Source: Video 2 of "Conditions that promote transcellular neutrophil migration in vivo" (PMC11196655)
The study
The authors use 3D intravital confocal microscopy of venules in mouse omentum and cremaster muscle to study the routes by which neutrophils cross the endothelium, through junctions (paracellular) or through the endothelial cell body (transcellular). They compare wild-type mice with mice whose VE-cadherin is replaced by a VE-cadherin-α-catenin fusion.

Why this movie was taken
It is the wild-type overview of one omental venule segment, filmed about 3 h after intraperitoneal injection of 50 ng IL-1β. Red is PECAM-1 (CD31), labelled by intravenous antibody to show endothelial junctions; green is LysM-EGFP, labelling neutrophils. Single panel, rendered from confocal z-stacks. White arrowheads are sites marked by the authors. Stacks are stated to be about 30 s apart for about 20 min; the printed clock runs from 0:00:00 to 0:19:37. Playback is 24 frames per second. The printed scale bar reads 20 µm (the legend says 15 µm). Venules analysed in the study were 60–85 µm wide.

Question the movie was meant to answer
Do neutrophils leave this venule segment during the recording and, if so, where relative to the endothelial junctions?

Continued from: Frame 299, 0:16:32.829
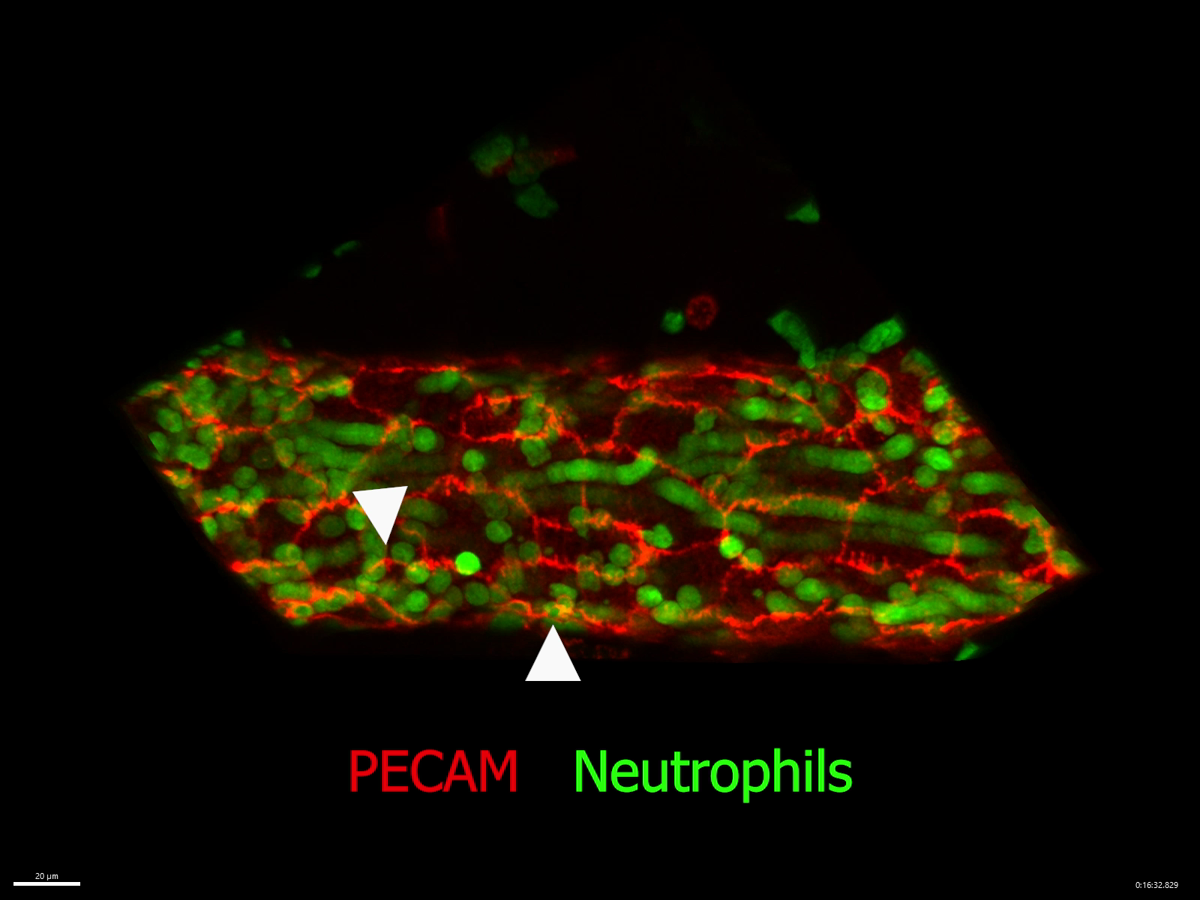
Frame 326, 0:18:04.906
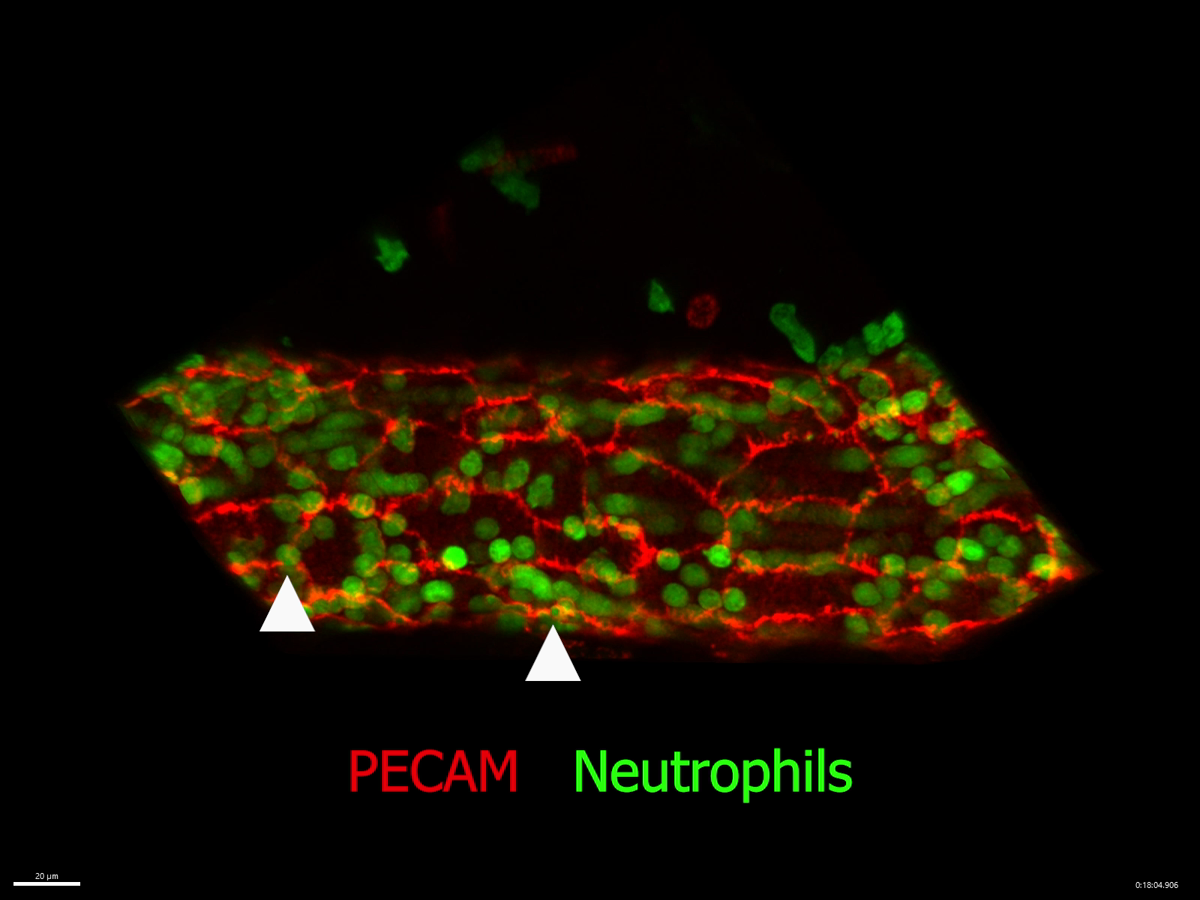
The venule opens a fresh junction near its near end. A rounded neutrophil has been sitting where three endothelial borders meet, and beneath it a PECAM-1 pore appears by about 17:30 and reaches roughly 4 µm by 18:04; the authors mark it. This is parting of the junction, not contact alone, although passage is not yet complete. At the earlier near-end site the border is continuous and the elongated neutrophil remains spread beside it. At the long-marked site, a PECAM-1 pore still surrounds a small LysM-EGFP focus, with PECAM-1 arching over neighbouring neutrophils and flattened bodies along the outer edge.

More neutrophils appear as rounded cells along the lower-populated half, where beaded trains become sparse by the latest stack. More firm arrest could explain this, but so could a dip in flow. The brightest neutrophil creeps about 4 µm over 1.5 minutes and the other about 3 µm, both staying round and attached. The far-end outside sliver disappears, so its origin stays unresolved.

In the tissue, the neutrophil resting beside the PECAM-1 ring becomes pointed and moves about 8 µm away from the vessel. Another enters the imaged volume, stretches, then rounds up with ruffled edges, as expected of actin-driven migration. The far-end cluster reshapes but stays against the outer wall.

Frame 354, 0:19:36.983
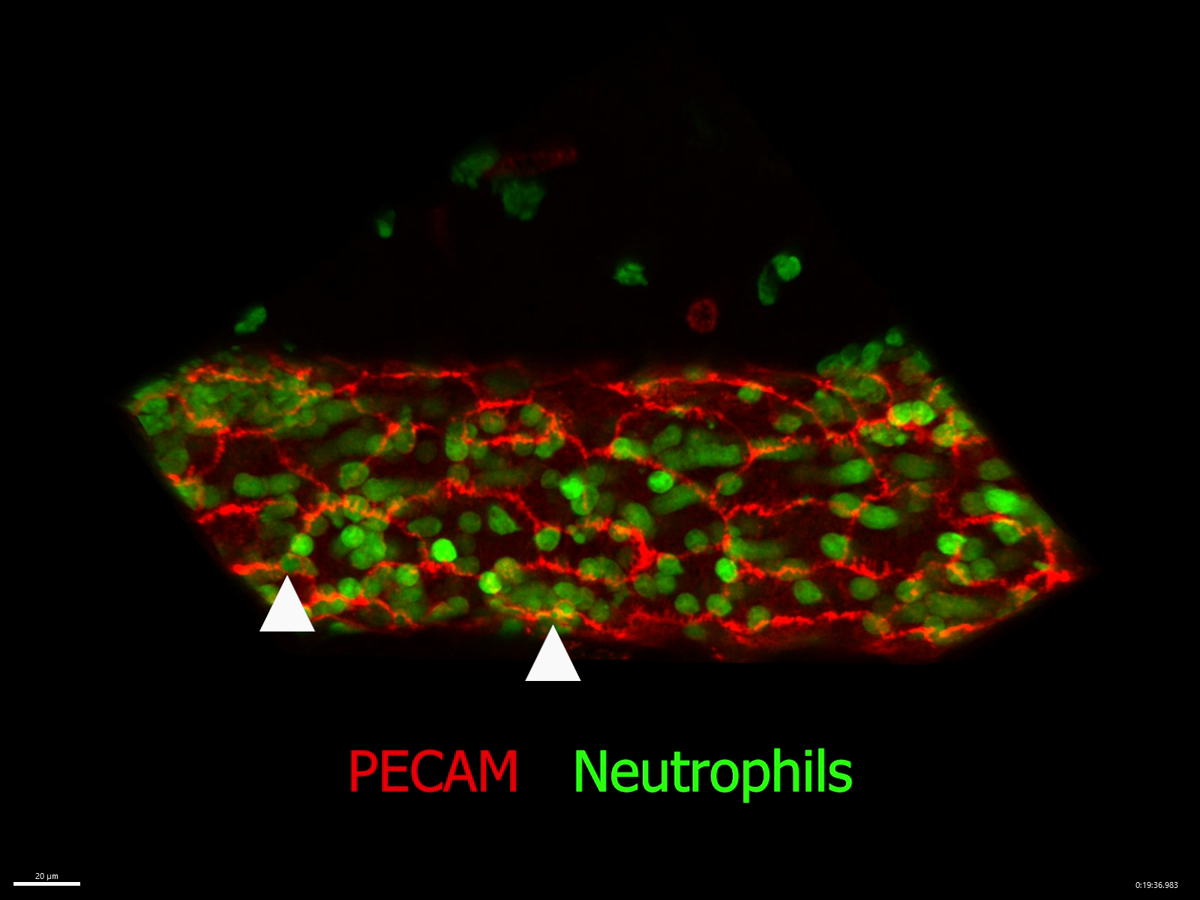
The venule ends the recording with a neutrophil caught in mid-crossing. At the near-end arrowhead, the PECAM-1 pore widens to roughly 4–5 µm, the rounded cell over it shrinks to a dim LysM-EGFP plug within the pore, and faint signal lies beside it, as expected for a body passing into the wall. At the long-marked site the pore narrows to little more than 1 µm, rounded cells crowd above it and flattened neutrophils still line the outer edge. Across the marked sites the pores lie on endothelial borders, which fits paracellular passage, although these cells stay against the wall rather than moving into the tissue.

Inside, beaded trains stay sparse and rounded cells dominate, from more arrest or weaker flow. One very bright neutrophil creeps about 3 µm, and another shifts 4–5 µm on its border, as expected for adherent cells.

Outside, the elongated neutrophil leaves the far-end cluster and moves roughly 16 µm away, while the remaining cells flatten along the wall; attachment there is reversible. The cell beside the PECAM-1 ring also moves about 10 µm away from the vessel. Near the near end, a faint sliver becomes an oval neutrophil about 10 µm outside the more populated wall. It may be a recent exit or have entered from outside the imaged volume.

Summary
In this IL-1β-inflamed venule, neutrophils rolled, arrested, crept along the wall and entered endothelial junctions, where PECAM-1 borders opened around them and later resealed. At 0:00 most LysM-EGFP signal formed beaded trains, probably rolling cells; rounded cells had largely replaced them by about 10:00, with little change afterwards. Very bright neutrophils moved stop-and-go toward the near end from about 5:00; flow-assisted slipping remains possible. Pores about 3–5 µm wide opened in turn on the lower-populated half. The middle gap, present at 0:00, closed by about 7:30. The left gap widened until about 8:36 and sealed by 10:36. The right pore of a neighbouring pair was open from about 5:30 to 11:08, its partner to the end. Two near-end pores sealed by about 15:30 and 16:33, and another opened from 17:30. Flattened neutrophils lay against the outer wall from about 6:40 onward. Tissue neutrophils migrated and clustered reversibly throughout. Distances assume the printed 20 µm bar; the legend's value would make them a quarter smaller.

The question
Neutrophils probably do leave the lumen during the recording, through junctions. PECAM-1 gaps open within borders and fill with LysM-EGFP. At the middle, left, right and near-end string sites the gap then closes with a flattened or spread neutrophil lying beside it (7:28, 11:08, 16:33). The authors mark such sites as paracellular, and the order matches other venules, where one neutrophil went from lumen through junction to beneath the endothelium in about 6 minutes (PMC6303217). What is not shown is departure from the vessel wall: these cells stay against it, depth is lost in projection, and a neutrophil may return to the lumen. The opposite-wall mark shows no resolvable pore, and the far-end outside cell at 12:44 may have come from elsewhere. Cross-sections through each pore would settle depth.

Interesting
First, crossings differ greatly in duration. Most pores lasted about 5–9 minutes, but one stayed open nearly the whole recording beside one that closed in under 6. It may serve successive neutrophils, or hold one stalled at pericytes or basement membrane. I am confident of the pore, not of the cell's identity. Photoconverting single neutrophils while labelling basement membrane would separate these.

Second, new pores opened within a few micrometres of old ones (7:28), and PECAM-1 arches rose over neighbouring neutrophils (18:04). PECAM-1-bearing endothelial protrusions at junctions act as exit hotspots elsewhere (PMC8437435), and could here. Live imaging of endothelial membrane and ICAM-1 would test whether they precede pores.

Third, rounded cells replaced trains mainly in the first ten minutes. Arrest may be rising, or flow falling, perhaps because adherent cells or imaging impede it. The trend is clear; its cause is not. Tracer beads to measure flow, with β2-integrin blockade, would test this.

